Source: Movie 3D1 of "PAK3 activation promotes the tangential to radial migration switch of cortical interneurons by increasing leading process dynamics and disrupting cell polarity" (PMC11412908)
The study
The authors ask how the kinase activity of PAK3, a p21-activated kinase mutated in human intellectual disability, affects the migration of embryonic mouse cortical interneurons. They electroporate interneurons from the medial ganglionic eminence (MGE) with eGFP alone or with eGFP-tagged PAK3 variants that are constitutively active or kinase dead, and follow them in co-cultures, brain slices and embryos.

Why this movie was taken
It is the control (eGFP only) for slice movies of the PAK3 variants. An electroporated E13.5 MGE explant was grafted into the lateral cortex, at the pallium-subpallium boundary, of a wild-type E14.5 coronal forebrain slice, cultured 24 h before imaging. White signal is eGFP in electroporated cells; host cells are not labelled. Single panel, epifluorescence macroscope, 34–35 °C, one frame every 10 min; the printed clock runs from 10:00 to 20:10 h. What time zero refers to is not stated. No scale bar or anatomical labels are in the frames.

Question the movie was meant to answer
Where in the cortical slice do control MGE cells go, and in which directions do they move?

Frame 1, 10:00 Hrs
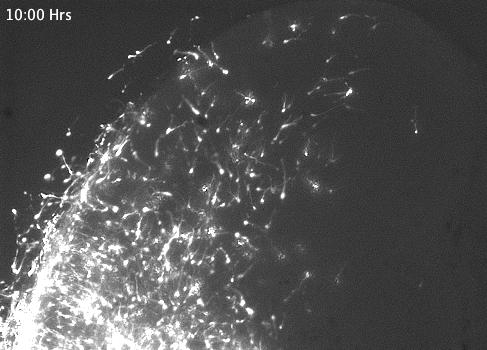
These are embryonic cortical interneurons, born in the MGE and migrating through wild-type cortex. In other work, such cells extend a branched leading process that samples guidance cues, then pull the nucleus forward in jumps, driven by microtubules and actomyosin. They travel tangentially in superficial and deep streams. Keeping one branch of a split leading process adjusts the heading mildly, whereas a new process from the soma can reverse polarity (PMC10695954); some cells then turn radially into the cortical plate. PAK3 acts downstream of Rac and Cdc42 on the cytoskeleton, so its kinase activity could affect branching, nuclear movement or turning. These eGFP-only cells set the baseline for where control cells go and which way they head.

Dispersal is already well under way. The labelled population is densest at one end of the superficial band, probably near the graft, and thins with distance; only a few cells have reached the farthest cortex. Many cells line the outer margin, probably a superficial, marginal-zone route, while others occupy deeper tissue, where individual cell bodies carry long processes at varied angles. Some lie just beyond the apparent margin and have probably crawled off the slice. Speckled clusters may be overlapping or out-of-focus cells, or labelled debris. A still cannot separate leading from trailing processes, so direction remains open, and saturation hides single cells in the densest region.

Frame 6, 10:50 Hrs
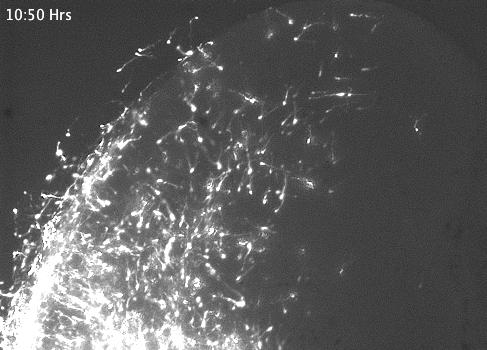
Most interneurons already move outward along the cortex or toward its surface: of 54 cell bodies that shift clearly in these 50 minutes, 30 go away from the graft side, 18 toward the surface, 6 deeper and none straight back. In distal cortex, one soma climbs its surface-pointing process in repeated steps. Near the deep edge, another comes up along a long process until it lies close behind a stationary soma on the same path. Such stop-and-go movement fits nuclear jumps powered by actomyosin and microtubules, though these are not labelled. The far cortex gains few cells.

Exceptions exist. At the inner edge of the labelled population, one cell body travels along its own process back toward the densely labelled region, so that process is leading. Other cells remodel almost in place: the most isolated cell barely moves while its process becomes forked, and a cell in the distal cortex now carries long processes at both ends, perhaps before choosing a direction. The marginal stream persists, but crowding hides traffic within it. Some speckled clusters now look elongated with processes, so these at least are living cells.

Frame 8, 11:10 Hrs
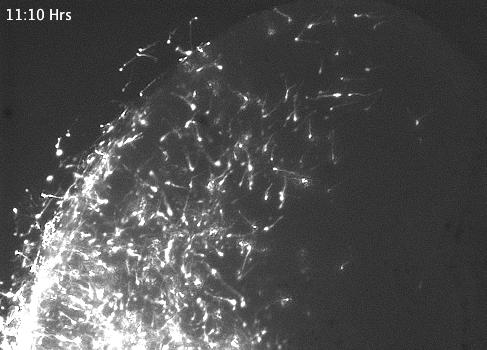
Individual interneurons still move in opposing directions. At the deep edge of the labelled population, two cell bodies that overlapped as one bright spot come apart: one slides back along its process toward the densely labelled region, while its neighbour stays at the end of a longer process. Chance overlap is likelier than division, since migrating interneurons are usually postmitotic. In mid-cortex, another soma advances in both 10-minute steps away from the dense region, along a process ahead of it, so outward traffic continues too.

The two-ended distal cell barely shifts its soma, but its process toward the far cortex appears longer and carries a bright swelling. In other work, such swellings hold the centrosome and Golgi and precede a nuclear jump; here it could also be a second cell. The most isolated cell edges toward its process, ending its pause. Many others stay put, consistent with asynchronous stop-and-go movement.

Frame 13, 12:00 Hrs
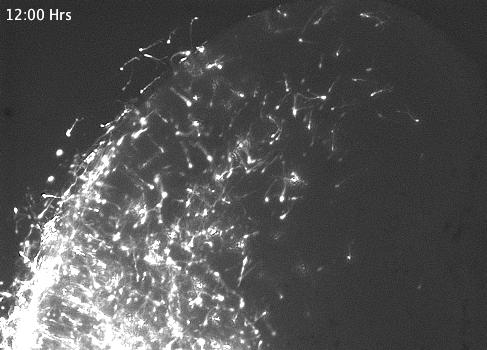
The interneurons keep dispersing, mostly outward or toward the surface, and one appears to reverse its polarity. In the distal cortex, the bright "swelling" becomes a separate cell by 11:30 and advances toward the far cortex in nearly even steps behind its process. Its neighbour meanwhile moves the opposite way, along a process toward the dense region, in smaller and smaller steps. The earlier two-ended cell was therefore probably two overlapping cells, now parting.

The farthest bright interneuron hardly moves its soma, but loses its process toward unoccupied cortex and, by 11:40, grows one back toward the labelled population. This fits turning by a new process from the soma; in other work, the nucleus and centrosome then follow such a process (PMC10695954).

The advancing mid-cortical cell covers most of its distance by 11:40 and then slows, as expected for intermittent nuclear pulling. In distal cortex, a soma continues its steady climb toward the surface. At the deep edge, one of the separated pair slides farther back while its partner stays. The far cortex still gains few cells.

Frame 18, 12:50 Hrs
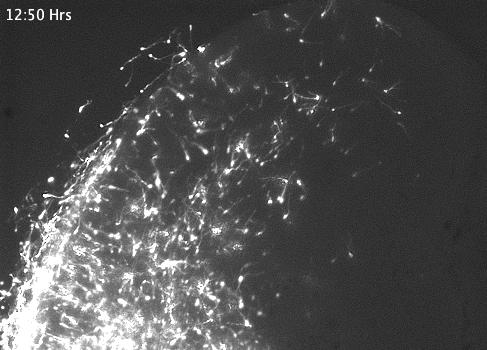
The farthest interneuron now completes the reversal it began earlier. After a pause at 12:10, its soma moves step by step back toward the labelled population along the process it grew on that side. This supports turning by a new process from the soma, with the nucleus following once that process is established, probably through a repositioned centrosome and actomyosin contraction.

A close neighbour travels the opposite way, toward the far cortex, along a process that is forked from about 12:10. A fainter cell between them and the deep tissue also drifts outward and deeper. Cells at almost the same depth therefore choose opposite headings, so no single cue fixes direction there, although most tracked cells still move outward or toward the surface.

Near the distal margin, another soma follows its process around the cortex, mostly after 12:20, so the superficial route carries outward traffic. At the deep edge, an elongated cell moves back toward the dense region, leaving a process behind. A cell beyond the slice edge moves parallel to the margin, then slows after 12:30. The deep isolated cell scarcely moves, and far cortex still gains few cells.

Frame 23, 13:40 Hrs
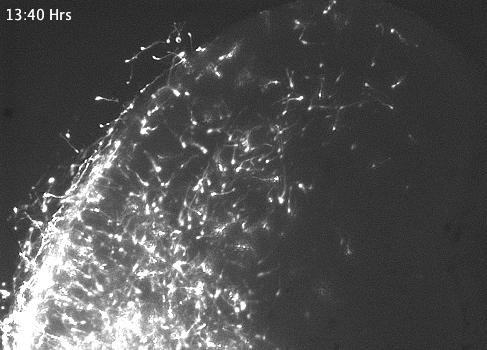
The two distal interneurons that chose opposite headings keep to them, so polarity, once set, persists for at least an hour or so. The one that reversed edges farther back along its process, while its neighbour advances toward unoccupied cortex. The neighbour's fork now looks like a single dominant process, consistent with keeping one branch and retracting the other. Near the distal margin, the leading soma continues around the cortex.

Movement toward the surface continues alongside. Of two neighbouring cells with processes pointing toward the outer margin, one soma moves up its process, mainly in a jump between 13:20 and 13:30, while the other stays. Shared orientation but separate timing suggests that each cell controls its own nuclear pulling, probably through actomyosin. A more distal cell likewise shifts outward along its process.

Beyond the slice edge, another soma follows its process, which swings toward the tissue. At the deep edge, one cell drifts back toward the dense region. The deep isolated cell barely moves while a fainter cell climbs past it toward the surface, and the far cortex remains sparse.

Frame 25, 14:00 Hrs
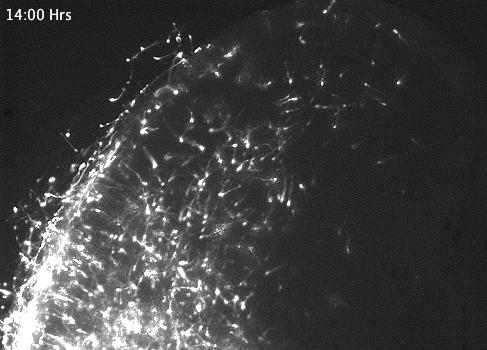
The interneurons continue their movement toward the cortical surface alongside tangential traffic. In the distal cortex, one soma climbs its outward-pointing process in both 10-minute steps. At the deep edge, another does the same by a shorter distance, so these cells cross the tangential routes rather than follow them, perhaps guided by radial scaffolds, which are unlabelled here. In mid-cortex, a soma also advances away from the densest region along its process, fastest after 13:50.

The two distal cells with opposite headings still keep them: one continues back along its process, while its neighbour steps outward and then pauses. Their polarity therefore persists despite asynchronous nuclear movement.

Beyond the slice edge, the soma keeps following its process toward the tissue, and the process now bends along the margin, suggesting steering ahead of the nucleus. Deep in the dense region, a star-shaped cluster resolves into at least two elongated bodies, probably overlapping cells. The overall dimming at 14:00 is more likely exposure or focus than cell loss.

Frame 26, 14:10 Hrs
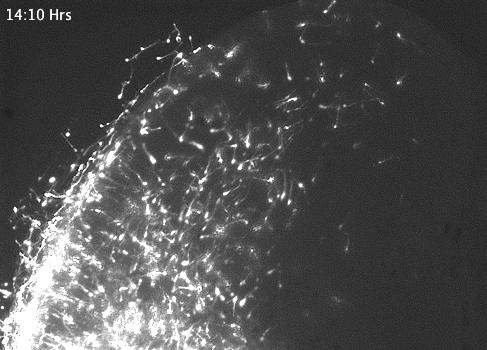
Several interneurons make nuclear steps along processes that were already in place, so this interval shows headings being carried out rather than newly chosen. The clearest is the cell beyond the slice edge: its soma advances again along its process, which keeps leading ahead beside the margin. Outside the tissue it probably crawls on the culture substrate or on other cells' processes. In mid-cortex, a soma steps away from the densest region behind a long process, while another, well inside the outer margin, edges up its thick process toward the surface.

Far out along the margin, the leading soma also creeps forward, so outward superficial traffic continues. Other cells, including the deep isolated one and the distal cell that reversed, barely move, consistent with independently timed pulling by actomyosin and microtubules.

Signal recovers at 14:10, supporting exposure or focus as the cause of the earlier dimming. A soma newly visible at the deep edge may therefore have come into focus rather than migrated in.

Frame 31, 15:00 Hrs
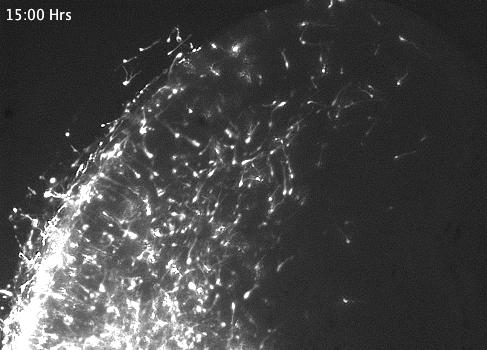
Outward and surface-directed movement continue together, while the deep isolated interneuron ends its long pause. That cell makes a clear step along its process between 14:20 and 14:30, then stops. Such a sudden jump fits intermittent nuclear pulling by actomyosin and microtubules and shows that its earlier stillness was not a loss of motility.

In the distal cortex, several somata climb outward-pointing processes, one gradually throughout the interval. Near the deep edge, neighbouring cells with nearly parallel processes also shift outward, perhaps guided by radial scaffolds, though these are unlabelled. Returning cells are a minority: one distal soma retreats along its process toward the labelled population, and a faint deep cell drifts back from the far cortex, while another, in sparsely occupied cortex, advances in small steps toward the far side.

Beyond the slice edge, the crawling soma advances until about 14:40, then pauses; from 14:30 it appears to carry two diverging processes, perhaps sampling directions before its next step. A deeper isolated cell drifts away from the dense region behind its process; its sharpening probably reflects focus.

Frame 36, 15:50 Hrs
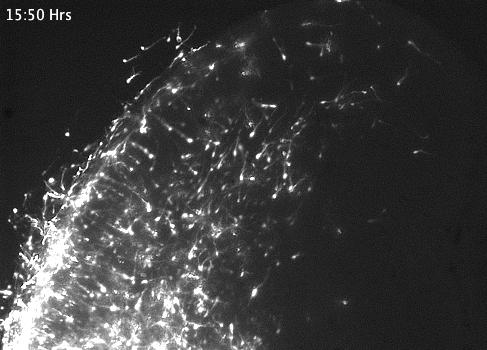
The interneurons mostly follow headings already set, while a few select or lengthen processes before moving. In nearly empty cortex, the outward-bound cell advances by similar steps in every frame, and its process shortens as the soma gains on it. This nearly continuous advance contrasts with the superficial distal cell, whose soma holds until 15:40 and then steps outward along a lengthened process, consistent with growth-cone advance before nuclear pulling.

Beyond the slice edge, the two-branched cell keeps only its distal-pointing process, supporting selection between branches, though its soma barely advances. In mid-cortex, one soma edges up its long process toward the surface; a deeper one stays put as its surface-directed process becomes longer.

Along the deep edge, an elongated cell moves outward, while another drops back toward the dense region in two bursts separated by a pause near 15:30. Deeper still, an isolated cell returns toward the labelled population while a faint neighbour travels away from it, toward the far cortex. Control cells thus still combine outward, surface-directed and returning movement, with outward movement the commonest. The lowest deep isolated cell has paused again; its fainter process may reflect retraction or focus.

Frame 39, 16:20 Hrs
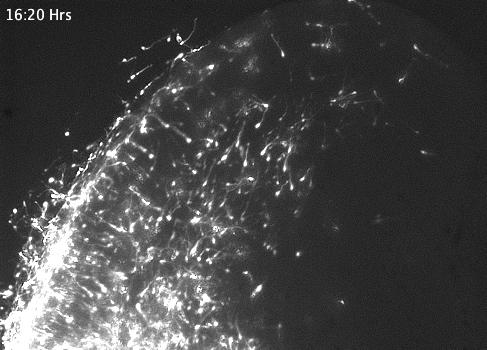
The interneurons continue to disperse, mostly outward or toward the surface, with steady and delayed advances side by side. In nearly empty cortex, the outward-bound cell still steps outward, but by smaller amounts and with little process ahead of it. The superficial distal cell keeps advancing along its process, while a soma at the distal margin speeds up after 16:00. Another distal cell takes its largest step before 16:00 and then slows, fitting independently timed nuclear pulling, probably by actomyosin and microtubules.

Surface-directed movement also persists: several somata along the deep side of the labelled population climb outward-pointing processes. In mid-cortex, one soma that had lagged behind its surface-directed process shifts slightly along it and becomes elongated, perhaps starting to translocate.

Beyond the slice edge, the cell that kept one branch now has a longer process, with its soma edging after it, so branch choice is followed by extension. By contrast, one distal soma slides back toward the outer margin as processes spread on that side. The far cortex still gains few cells.

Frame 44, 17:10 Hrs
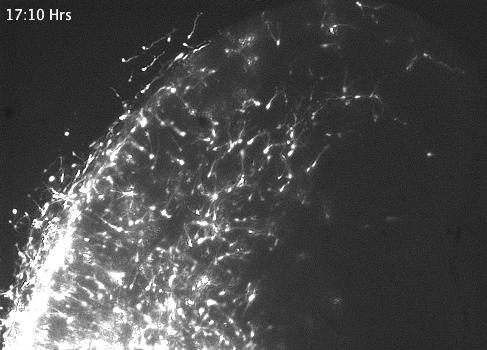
Most interneurons hold tangential headings away from the graft side while others climb toward the surface, so several routes run in parallel. In the distal cortex, two somata climb outward-pointing processes: the one nearest the margin steps mainly around 16:40 to 17:00, the deeper one mostly before 17:00. Along the deep edge, another soma advances obliquely outward behind a process that becomes longer, consistent with growth-cone extension preceding nuclear pulling.

The superficial distal cell now extends its process farther around the cortex, and its soma follows mostly after 16:40; a neighbour moves up just behind it. Deeper, several cells come to lie end to end, perhaps sharing a tangential path. Beyond the slice edge, two somata advance along processes parallel to the margin.

Within the dense population, an elongated cell shifts back toward the outer margin, then appears branched after 16:50, perhaps sampling new headings, although overlapping processes could look the same. The cell in nearly empty cortex moves only slightly, and the lowest deep isolated cell blurs, probably through focus.

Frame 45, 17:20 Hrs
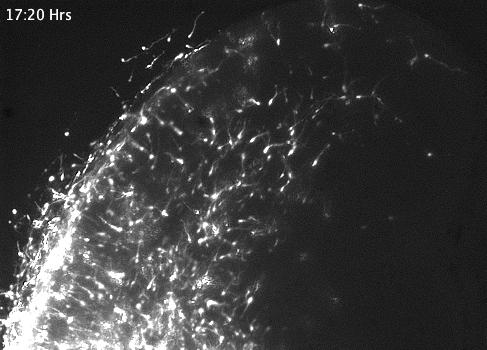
The interneurons mainly carry out headings already set. At the deep edge, the cell moving obliquely outward makes a clear nuclear step: its soma moves up while the process tip hardly shifts, so the process shortens. This is the pulling phase expected after growth-cone extension, probably driven by actomyosin. Nearer the surface, another soma moves up its outward-pointing process by a smaller step. In mid-cortex, one soma instead slips deeper along a process reaching toward other labelled cells, so opposing radial movement persists.

At the superficial front, the leading soma pauses while its process reaches slightly farther, and its neighbour closes the gap behind it, again showing independent timing. Beyond the slice edge, one soma advances along its process beside a nearly stationary neighbour. The cell in nearly empty cortex stays paused. Several processes look sharper within the dense population, but the overall dimming suggests focus or exposure rather than new growth.

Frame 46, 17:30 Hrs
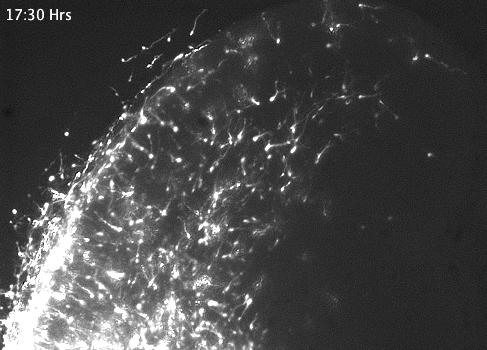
The interneurons split between extending and pulling phases, largely along headings already set. The cell moving obliquely outward at the deep edge, which shortened its process last time, now edges forward behind a process that looks longer, as if a new cycle of growth-cone extension has begun, although a nearby labelled spot may add apparent length. In mid-cortex, another cell seems to do the same: its process reaches farther away from the dense region while its soma shifts only slightly.

Other cells are pulling. Several somata in distal cortex and along the deep edge take small steps up their outward-pointing processes, and one beyond the slice edge advances along its own. At the superficial front, the trailing neighbour edges nearer the almost stationary leader, but its thin process bends away from the leader toward the outer margin, so it may be steering elsewhere rather than following. Deep in the dense population, one soma edges surface-ward while its process tip bends, perhaps sampling a new direction. The cell in nearly empty cortex stays paused.

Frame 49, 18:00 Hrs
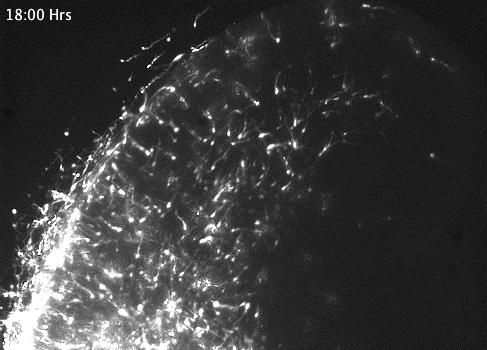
The interneurons keep moving mostly outward and toward the surface, and one at the superficial front now turns away from the cell ahead. The trailing neighbour's soma rounds the bend in its process and moves toward the outer margin, while the process tip points back toward the labelled population. Here the existing leading process was redirected and the nucleus followed it, unlike turning by a new process at the rear. The leader ends its pause after 17:40: its soma advances while its visible process shortens, as in nuclear pulling, so the gap between the two cells widens.

In distal cortex, a soma makes a clear step up its outward-pointing process between 17:40 and 17:50, then stops. A mid-cortical soma steps at much the same time, leaving a thin trailing process, while another moves away from the dense region and slows after 17:50. At the deep edge, the obliquely moving cell continues to advance. Closer to the graft, a process spreads deeper from one soma, though it could belong to an overlapping neighbour. Beyond the slice edge, a cell advances until about 17:50, then slows. The far cortex still gains few cells.

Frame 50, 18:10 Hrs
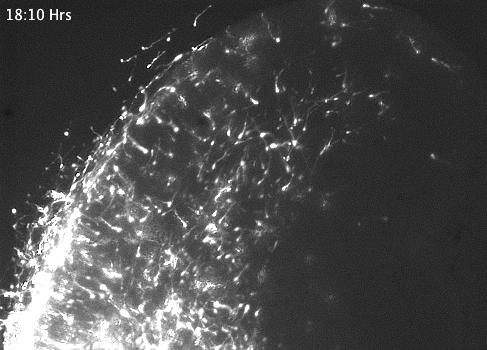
The interneurons mostly make short nuclear steps along existing headings, while a few appear to revise theirs. In mid-cortex, a soma beside a chain of labelled cells moves slightly away from the dense region and rounds up at the base of its process, losing its earlier elongated, bent outline, as expected when the nucleus finishes a translocation. Closer to the graft, two somata edge up outward-pointing processes. In one, the process tip shifts too, so extension and nuclear pulling probably overlap here.

Another soma there barely moves but now shows a second short process diverging from the first, consistent with branching to sample directions, although a neighbour's process could look the same. In distal cortex, a thin extension toward the unoccupied side disappears, perhaps through retraction or a focus change. At the superficial front, the trailing neighbour pauses with its process still pointing toward the margin and back, so its turn has stalled. The far cortex remains sparse.

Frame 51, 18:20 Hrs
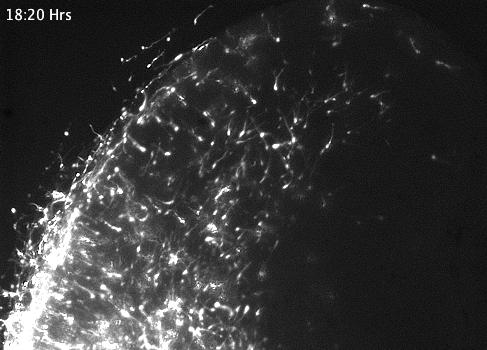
The interneurons mainly pull their somata along existing processes, and one of the branched cells resolves into a single axis. In mid-cortex, a soma that had sat at the junction of diverging processes becomes a slender, curved body aligned with the process on the graft side, while its other processes are no longer visible. This fits branch selection and the start of nuclear translocation, although a focus change could also hide branches. Its close neighbour makes a small surface-directed step, so its process shortens. Nearby, another process appears to hook back on itself while its soma stays put, perhaps a growth cone turning ahead of the nucleus.

At the superficial front, the leader steps outward while its neighbour stays, so the gap widens; the neighbour's turn remains stalled. At the deep edge, the oblique cell's body becomes compact beneath a longer outward-pointing process, suggesting a new extension phase. A deep isolated cell slips back toward the labelled population. The general dimming is probably focus or exposure, not cell loss.

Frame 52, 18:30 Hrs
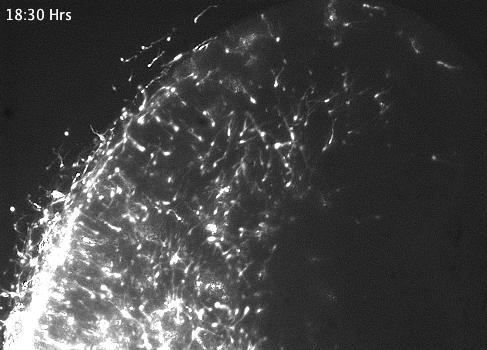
The interneurons mainly take small nuclear steps along axes already chosen, with little new dispersal. In mid-cortex, the curved cell that had settled on one axis shifts slightly toward the graft and shortens, its visible process on that side largely gone. This supports branch selection followed by nuclear pulling, probably by actomyosin. Its close neighbour instead edges surface-ward beneath a process that now looks longer and hooked at its tip, perhaps a growth cone sampling a new direction.

In distal cortex, one soma inches up its outward-pointing process, while the deep isolated cell slips back again toward the labelled population, so opposing headings persist. Just deep to the dense margin, cells with parallel surface-directed processes keep their somata in place: orientation alone does not mean movement.

Closer to the graft, a star-shaped cluster now shows an elongated body with an outward process, but recovered brightness suggests focus or exposure revealed it. At the superficial front, the trailing neighbour stays stalled in its turn.

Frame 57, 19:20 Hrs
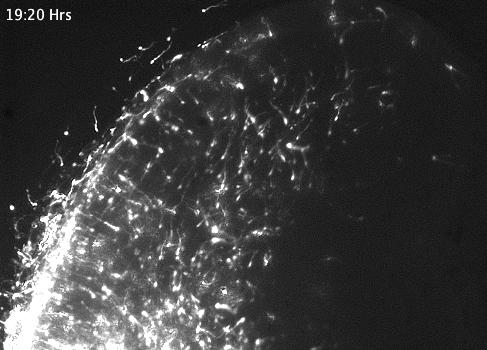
The interneurons near the graft now break out of their crowded clusters in parallel, so deep traffic away from the graft becomes more obvious. By 19:00 one star-shaped cluster has opened into separate cells, and below it elongated somata lie behind nearly parallel processes pointing away from the dense region, then edge forward. The cluster was therefore probably overlapping cells, perhaps now sharing a substrate. Ahead of them a thin, forked process becomes visible from 19:00, consistent with branch sampling, although focus could have revealed it.

In distal cortex, two somata climb long outward-pointing processes, covering most of the distance by 19:00, while a bright cell advances toward the far cortex along its own. In the deep sparse tissue, an isolated cell goes on sliding steadily back toward the labelled population.

At the superficial front the leader moves outward, while its stalled neighbour resumes, mostly between 18:50 and 19:10, and follows its redirected process toward the outer margin, blurring as it goes. At the slice edge, a soma leaves the crowded margin behind a process that points away from the tissue. Far cortex remains sparse.

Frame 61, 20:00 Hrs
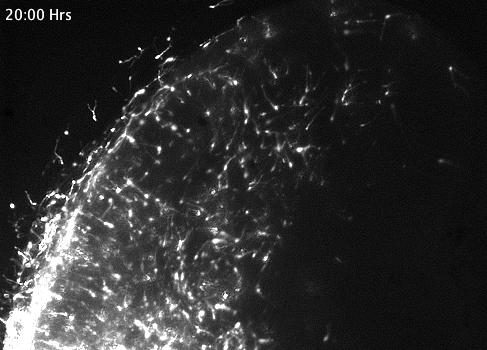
The interneurons keep pulling forward, mostly toward the surface or away from the dense region. In distal cortex, two somata climb outward-pointing processes. The bright cell aimed at the far cortex advances until about 19:40, then slows. In sparsely occupied cortex, the outward-bound cell instead pauses until about 19:50 before a short step, so nuclear pulling remains independently timed.

Beyond the slice edge, one soma moves up behind its single process, which shortens and becomes forked by 19:50. This fits branching to sample new headings, which depends on the cytoskeletal machinery PAK3 could regulate.

Near the graft, two neighbouring cells edge outward side by side, in keeping with their probable shared substrate. At the superficial front, the leader's soma pauses while its process forks and one branch reaches inward, perhaps testing departure from the margin. Another superficial cell, farther back along the margin, steps outward by 19:40 and then pauses, also with a process pointing inward. A deep isolated cell shifts farther into unlabelled tissue by 19:40, then stops; few others join it.

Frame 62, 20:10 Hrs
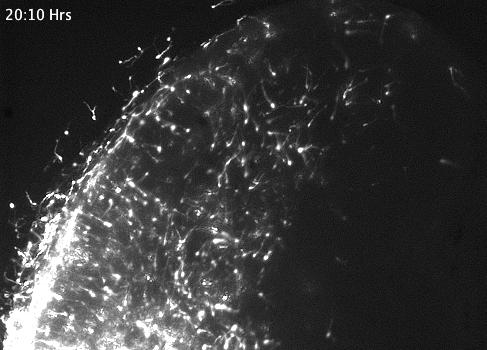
The interneurons end the recording still choosing branches and pulling nuclei. Beyond the slice edge, the recently forked cell lengthens one branch away from the tissue while the other shortens and its soma barely moves, consistent with branch selection before translocation. In distal cortex, several somata step up outward-pointing processes. In mid-cortex near the margin, by contrast, an elongated soma shifts deeper along a process toward its neighbour.

Near the graft, the two side-by-side cells edge outward again, and the forked process ahead of them now looks longer and curved, though focus may contribute. At the superficial front, a process arcs farther around the margin and inward, perhaps from the paused leader or an overlapping cell. The lowest deep isolated soma steps toward the surface.

Control cells have thus moved mainly away from the graft and toward the surface, through superficial and deep tissue. Fewer than one in five headed deeper or back, several turned or reversed, and few reached the farthest cortex. This outward bias with flexible turning is the baseline for comparing PAK3 variants.

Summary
MGE interneurons colonise cortex by extending a leading process, choosing among branches and pulling the nucleus forward in steps; in other work, microtubules and actomyosin drive this. At 10:00 the eGFP cells had already spread from the dense, presumably graft-side region along the outer margin and through deeper cortex. They then moved mainly outward and toward the surface, cell by cell rather than as one front. Somata climbed surface-pointing processes from the first hour to the last, without a clear rise. Between 11:10 and 12:50 the farthest bright interneuron lost its forward process, grew one toward the labelled population and moved its soma back along it, while a close neighbour headed outward. From 17:10 a superficial cell turned differently: its leading process bent toward the margin and its soma followed. Process extension often preceded somal movement, as at the superficial front around 15:40, and neighbouring cells stepped at different times. Near the graft, crowded cells separated and moved outward by 19:20. At 20:10 the farthest cortex was still sparsely occupied.

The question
Control cells occupy a superficial stream along the margin and a broader deep territory, and some move between depths. Of 277 cell bodies inside the slice that could be followed for about an hour or more with a clear net shift, 52% moved away from the graft along the cortex, 33% toward the surface, 9% deeper and 6% straight back. In E16 slices of other work, about 20% of interneurons move in the opposite, mediolateral direction (PMC1950908); a graft placed laterally would favour outward movement here. The movie answers the question for resolvable cells. Frames 11:30–13:40 show reversal and opposite headings, 10:00–13:00 already show surface-directed movement, and 16:20–18:10 show outward superficial traffic. Cortical layers are unlabelled, so entry into the cortical plate is inferred from direction alone, and saturation hides the densest streams. In the single kinase-dead movie, followed the same way, 52% also moved outward but 21% toward the surface; one slice per condition cannot establish a difference.

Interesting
First, the deep side of the labelled population shifts little from 10:00 to 20:10, although motile cells lie along it. Some cells cross it, and at least two isolated deep cells later travel back toward the population, as at 14:10–18:50 and 18:00–20:10. This could reflect a repulsive or non-permissive deep zone, or simply slice thickness and focus. Confidence is moderate for the boundary and the returns, low for their cause. Layer markers, confocal depth imaging and blockade of repellent or chemokine receptors would test it.

Second, neighbouring cells near the deep edge share nearly parallel outward processes at 16:20, yet their somata move at different times. A common scaffold may set orientation while each cell times its own nuclear pulling. Confidence is moderate for the pattern, low for the scaffold. Radial-glia labelling or disruption, with centrosome imaging, would test it.

Third, cells apparently beyond the slice edge travel beside the margin and still branch and select, as at 14:30–16:20 and 19:50–20:10. Branch choice may therefore not require surrounding cortex. Confidence is moderate, because thin tissue or meninges could lie there. Membrane labelling of the host slice and culture on defined substrates would test it.

